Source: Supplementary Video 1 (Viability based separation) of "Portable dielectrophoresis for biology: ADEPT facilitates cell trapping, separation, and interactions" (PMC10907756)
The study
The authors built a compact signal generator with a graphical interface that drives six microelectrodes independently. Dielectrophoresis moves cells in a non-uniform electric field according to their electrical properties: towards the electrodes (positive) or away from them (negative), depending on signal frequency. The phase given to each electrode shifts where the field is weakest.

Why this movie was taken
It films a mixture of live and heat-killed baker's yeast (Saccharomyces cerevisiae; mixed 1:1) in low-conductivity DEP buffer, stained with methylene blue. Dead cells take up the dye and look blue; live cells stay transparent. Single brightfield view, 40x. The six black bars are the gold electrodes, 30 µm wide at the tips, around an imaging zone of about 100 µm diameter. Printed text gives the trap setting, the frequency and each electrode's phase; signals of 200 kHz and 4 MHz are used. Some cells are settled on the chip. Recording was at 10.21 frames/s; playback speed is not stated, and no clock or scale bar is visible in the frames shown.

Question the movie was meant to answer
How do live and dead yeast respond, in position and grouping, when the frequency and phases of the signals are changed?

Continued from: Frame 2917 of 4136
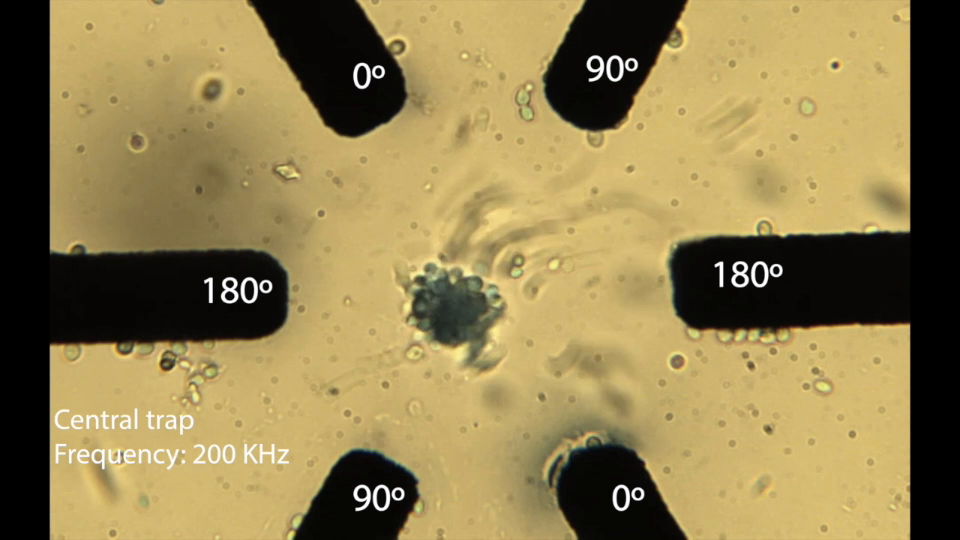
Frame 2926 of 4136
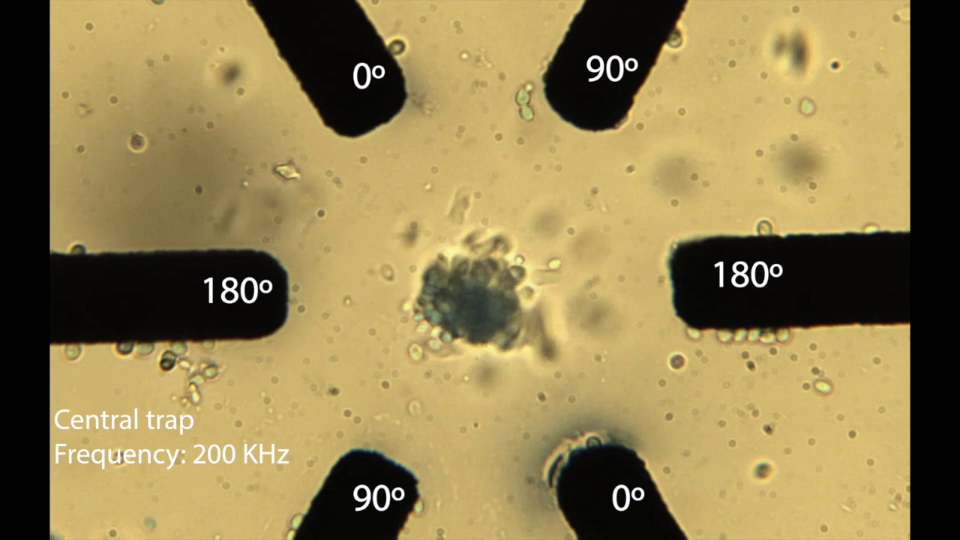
Live yeast are now rejoining the dead at the central 200 kHz minimum, so the viability sorting built up at 4 MHz is being erased within a few frames. The long streaks have collapsed into short smears beside the heap, consistent with negative dielectrophoresis fading as cells near the minimum. The heap broadens and moves most of the way to the middle of the ring. Less-stained, blurred cells now crowd its upper side, probably live arrivals from the emptied tips riding above the stained core. The last obvious cell at the upper 90° tip is gone, so it was held by the field rather than firmly stuck.

Contact with the chip still matters: pale cells, some of them faintly stained, trail at the heap's rear, and an isolated clear cell beyond them stays put. The small pair on the opposite side has not moved; the advancing heap has reached it. Rows along the right 180° electrode also hold, and a few suspended cells hover above the trap.

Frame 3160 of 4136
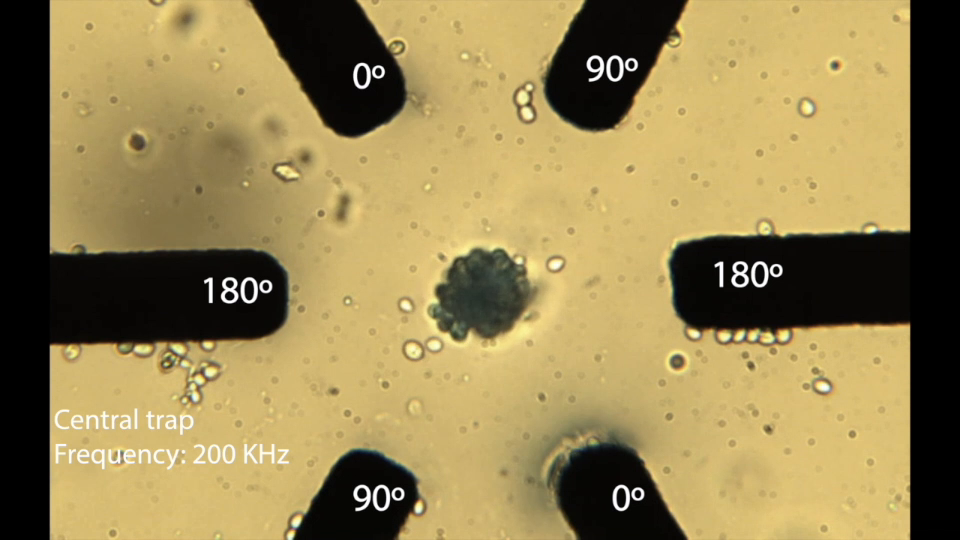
The mixed yeast heap is now settling into the 200 kHz central trap as a compact, nearly round mound. The loose crown of recently arrived, paler cells is drawn in early, and little changes afterwards except at the rim. Repulsion from every side probably packs the cells inward and upward, with dipole attraction helping hold them together. The mound's more uniform darkness probably comes from overlapping, dye-loaded cells hiding the live arrivals; it does not show that these cells left or died.

Suspended dark cells still arrive from several directions, and a blurred group slows as it closes in from the right, as expected where the field gradient weakens. Farther out, a short vertical chain creeps inward, probably two cells linked by dipole attraction.

A few clear cells around the mound stay in place as its edge contracts and some near neighbours are absorbed. These are probably live cells stuck to the chip; their brighter look is a focus effect. Clear rows along the right electrode also persist.

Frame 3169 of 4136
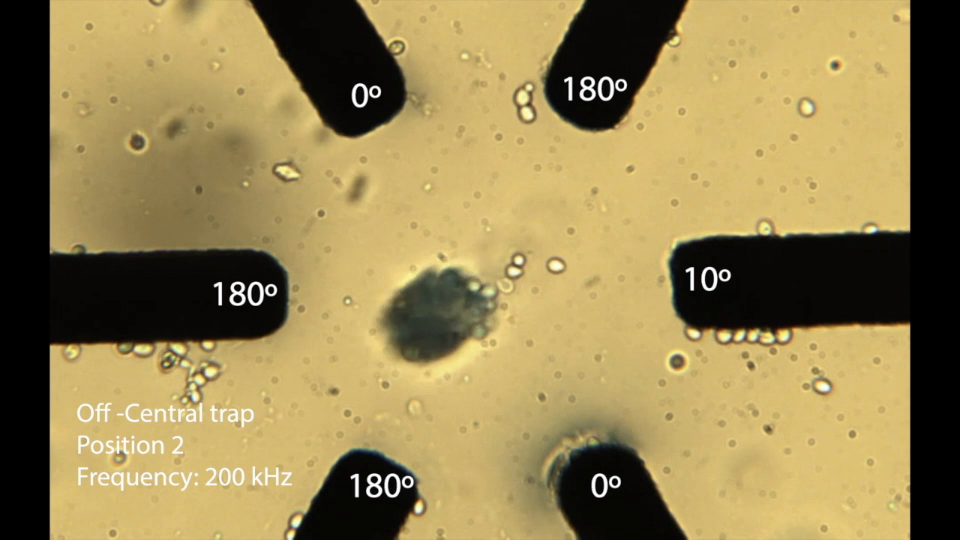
The mixed yeast heap is leaving the centre for the off-centre 200 kHz minimum, still repelled by the field and probably carrying live cells with the dead. It holds still just after the phases change, then shifts within a few frames toward the gap between the neighbouring 180° electrodes, its leading edge smeared. Dead cells took this direction at 4 MHz under the same phases. Phase therefore seems to set where the minimum lies, while frequency sets which cells it holds.

The move exposes bright cells along the heap's rear, a pale cell, and beyond them a bright pair. That pair sits exactly where the faintly tinted pair stood before the heap covered it, so it was overrun and uncovered rather than shed, and it probably adheres to the chip. Brightness at this focal level does not prove that the rear cells are live. The isolated clear cell stays put, while the heap overruns clear cells on its forward side.

No new fan forms at the tips, as expected without live-cell attraction. The suspended short chain reverses outward and tilts, perhaps from redirected force or displaced fluid.

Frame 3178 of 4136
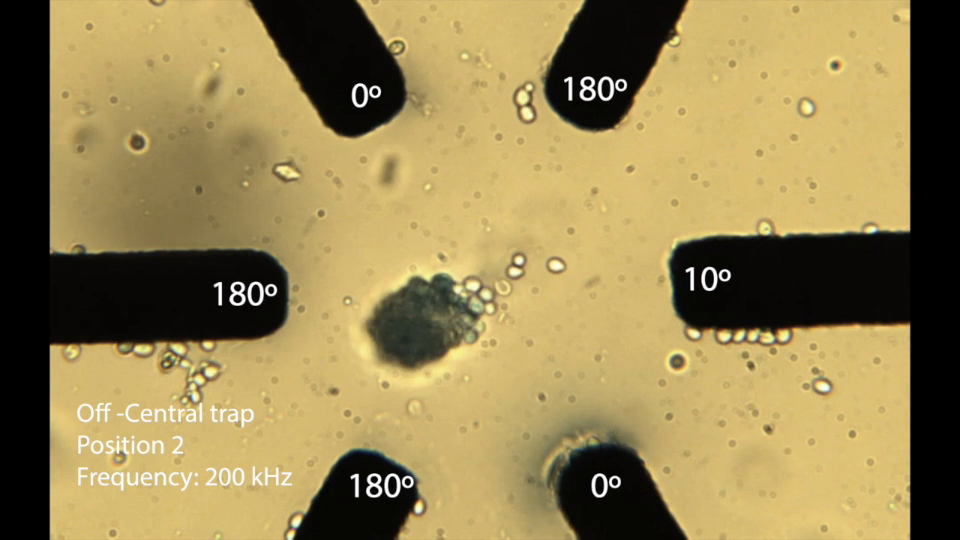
The mixed heap has nearly reached the off-centre 200 kHz minimum, and its rear is coming apart as it settles. The bulk creeps only a short way further toward the gap between the neighbouring 180° electrodes, and its smeared leading edge becomes distinct, consistent with negative dielectrophoretic force fading there.

The bright cells along the rear barely move; the stained bulk slides off them, uncovering a loose layer of several bright cells and a few pale stained ones. Some of the bright cells also have a faintly bluish interior, so they are not all clearly live, and contact with the chip probably matters more than viability. None moves toward the electrodes, so there is no sign of attraction. The bright pair behind the heap also stays put.

The suspended chain moves sideways toward the upper gap, turning closer to vertical, rather than following the heap. Redirected repulsion or local flow could explain this; its turning may also reflect dipole alignment with the new field.

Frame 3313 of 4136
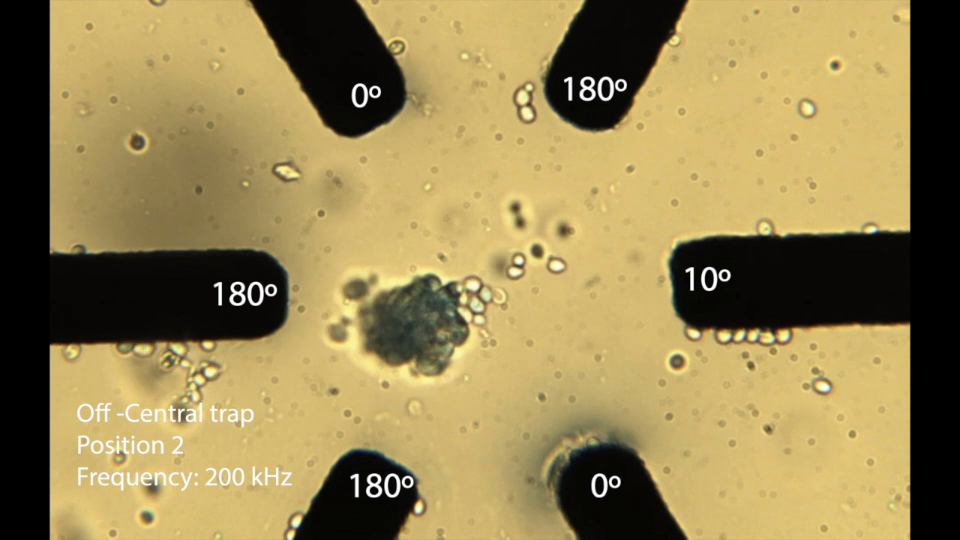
The heap first tightens, then loosens, and a few cells leave it toward an electrode although the printed 200 kHz setting has not changed. Early on, the pale stained laggards at the rear are drawn in or covered, while the brighter cells beside them stay, probably through stronger adhesion.

Around mid-interval the mound begins to broaden, its footprint growing by about a tenth while its centre stays at the minimum. Its rim turns ragged, individual cells become distinct on the opposite side, and two small groups separate toward the left 180° electrode, moving faster as they go. A field that is reduced or off would let stacked cells slump and spread. Accelerating movement toward an electrode fits better with a few cells becoming attracted, as after a change of frequency that the label does not yet show. No cell has reached a tip, so this stays uncertain.

The suspended chain travels quickly at first, then slows as the heap loosens, and sharpens, probably sinking. Other dark cells also come into focus near the stationary pair and have not yet joined the heap.

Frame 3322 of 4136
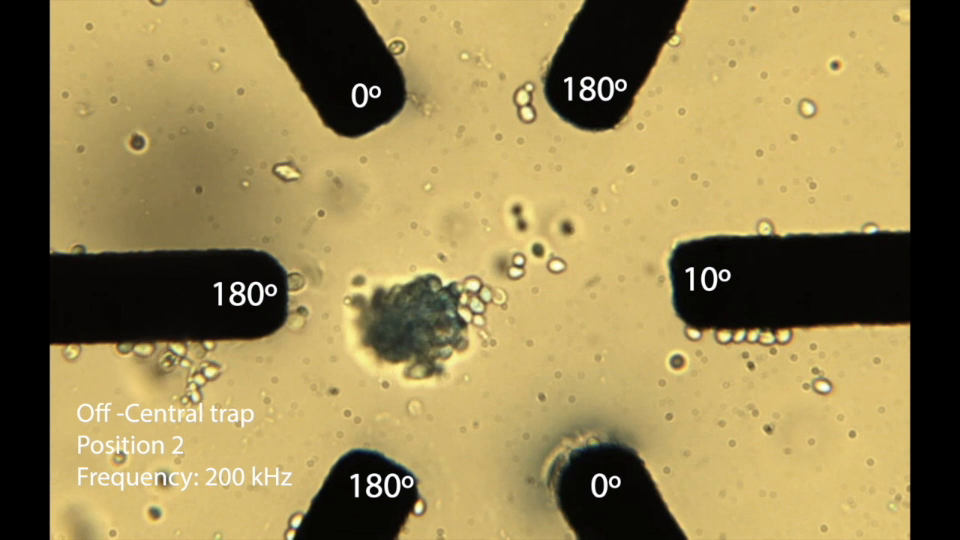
A few live yeast now appear to be attracted to the electrode again, which suggests that the signal has already changed to 4 MHz although the label still reads 200 kHz. The two small groups that had loosened from the heap cross the gap to the left 180° tip within a few frames, then stay pressed against its edge. At the tip the larger cells look pale and round, so their earlier darkness was probably blur; one has a small dark partner, perhaps carried along. Such a fast, directed run fits positive dielectrophoresis better than slumping or drift. A brief signal gap before the switch remains possible.

The stained core hardly moves, as expected if dead cells are still repelled under unchanged phases. A few dark cells still fringe its rim, and a clearer one stands out at its lower edge. The bright cells behind the heap stay put, so sorting has only begun; some have a faint dye tint, so they may be adherent dead cells rather than live ones that failed to respond.

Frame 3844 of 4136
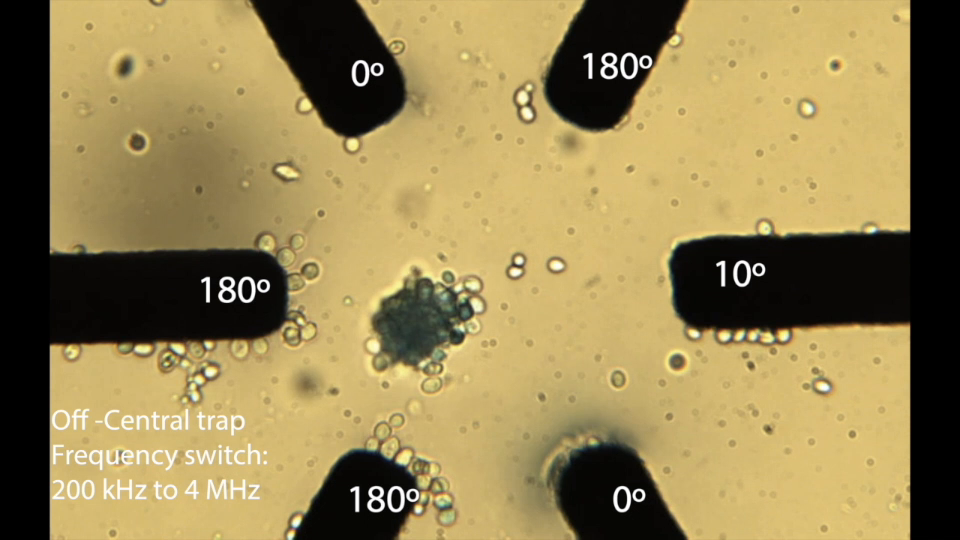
Live and dead yeast separate again, confirming that the signal had already gone to 4 MHz, as the printed label now states. Pale cells form a fan at the lower 180° tip early in the interval, then leave the heap more slowly. The left 180° tip gains cells too, and one reaches the upper 0° tip later, all as expected for positive dielectrophoresis. That live cells respond again suggests their membranes still work after the earlier exposures.

The heap contracts into a darker, compact core, consistent with losing live cells. Dark suspended cells near the stationary pair pass it and join the heap's rear, one straggler arriving late.

Sorting remains imperfect, but less so than the bright rim suggests. When the focal level shifts early in the interval, several bright cells at the heap's rear turn plainly dye-coloured, while the isolated clear cell does not, so most of that rim is probably dead. In the other direction, one deeply stained cell crosses to the lower fan in a short file of pale cells and stays. Dipole attraction to its live neighbours probably carried it, though it could also be incompletely ion-depleted.

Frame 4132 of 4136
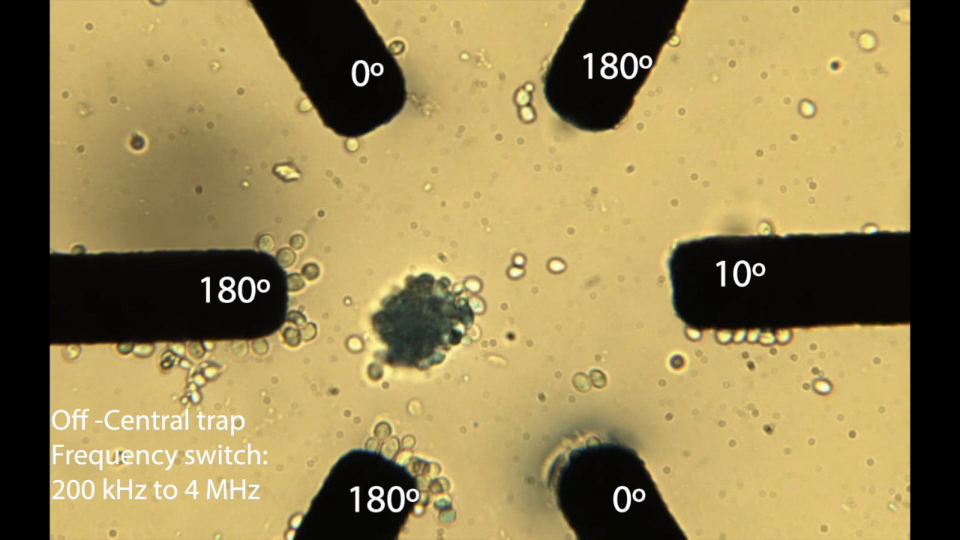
The 4 MHz off-centre trap is still purifying its dead-cell heap, though more slowly, losing live cells one or two at a time while gaining dark ones. Two dark suspended cells join its rim, one early from the left and one from above, which sharpens and probably sinks as it arrives.

A pale pair detaches from the lower edge and bypasses the nearby 180° tip. Its speed nearly triples as it heads toward the gap between the lower 0° and the 10° electrodes, and it turns from upright to nearly level. Acceleration out of a field minimum fits positive dielectrophoresis, and the turn may be dipole alignment. However, a pale cell already ahead of it travels on outward through that gap without being captured, so flow may contribute. A clear cell on the opposite rim only creeps off toward the left 180° tip, probably slowed by chip contact.

Most captured cells hold at the left and lower 180° tips, including the stained cell in the lower fan. The bright cells on the heap's rear also stay; they showed dye at another focal level, so they are weak evidence that live cells remain there. Sorting is still under way as the recording ends.

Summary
Intact live yeast and leaky, heat-killed yeast polarize differently, so frequency decides which cells are repelled from the electrodes, while phase places the field minimum where repelled cells gather. (Times are frame numbers; playback speed is unknown.) Scattered cells (1) entered the 200 kHz central trap as a mixed cloud by 172 and a packed cluster by 694. By 973 the mixed cluster had followed the off-centre minimum. At 4 MHz, undyed cells streamed from it to an electrode tip and stayed fanned out there (by 1504), while stained cells stayed in the trap. Reversing the phases carried the stained heap across the centre by 1702, and it gained dark cells and lost clear ones until about 2746. Return to 200 kHz shifted live cells between tips, then stripped them off (2908–2926) and remixed them with the dead. The mixed heap then moved off centre (3160–3178). A second sorting began by 3322, before its label, and was still under way at 4132. Some clear and some stained cells stayed fixed, probably by adhesion.

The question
The movie answers it clearly in kind, but only partly in degree. At 200 kHz, live and dead cells are both repelled and share one cluster (694, 2926–3160), which follows the phase-set minimum (973, 3169). At 4 MHz, dead cells stay grouped at the minimum and follow it (1702), while many live cells go to electrode tips (1504, 2746, 3844–4132). The sorting is reversible and repeats. This pattern matches yeast in tap water, where live cells become attracted near 1 MHz and dead cells stay repelled; in deionized water both kinds were attracted across several hundred kHz (PMC8001765), so the result depends on buffer conductivity. Purity and yield are not measured: stacking hides cells, adhesion holds some, and stained cells can look clear at some focal levels, as most bright cells at the heap's rear do after 3169. Some labels do not match the moment of switching, so response times are uncertain. The membrane explanation fits, but is not tested here.

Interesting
1. Dye and electrical behaviour sometimes seem to disagree: a deeply stained cell sits in the lower fan (4132). It crossed in a file of pale cells, so dipole attraction probably towed it; a state in which dye entry and ion loss are uncoupled is less likely. Low confidence. Test: track isolated cells after graded heating, using propidium iodide and frequency sweeps.

2. Fixed cells are not all live. One isolated cell behind the heap is clear, but the pair beside it and the pair near the upper 180° electrode look faintly tinted next to clear cells at the same focal level (2746). Adhesion here may therefore depend on early settling more than viability. Low to moderate confidence. Test: compare detachment of live and killed cells under flow, on coated and bare chips.

3. Live cells respond at 4 MHz again after earlier exposures (1504, then 3844), suggesting that their membranes stay intact. Moderate confidence for polarization, low for health; the responders may not be the same cells. Test: recover them, then measure colony formation and dye uptake against unexposed controls.

4. A touching pair spins clockwise about once every 42 frames before the phases are reversed, then turns the other way (1504–1702). A rotating component of the field is the likely cause, so the same chip might read cell properties by rotation. Moderate confidence, from one pair; flow is possible. Test: vary the phase steps and record spin of single live and dead cells.

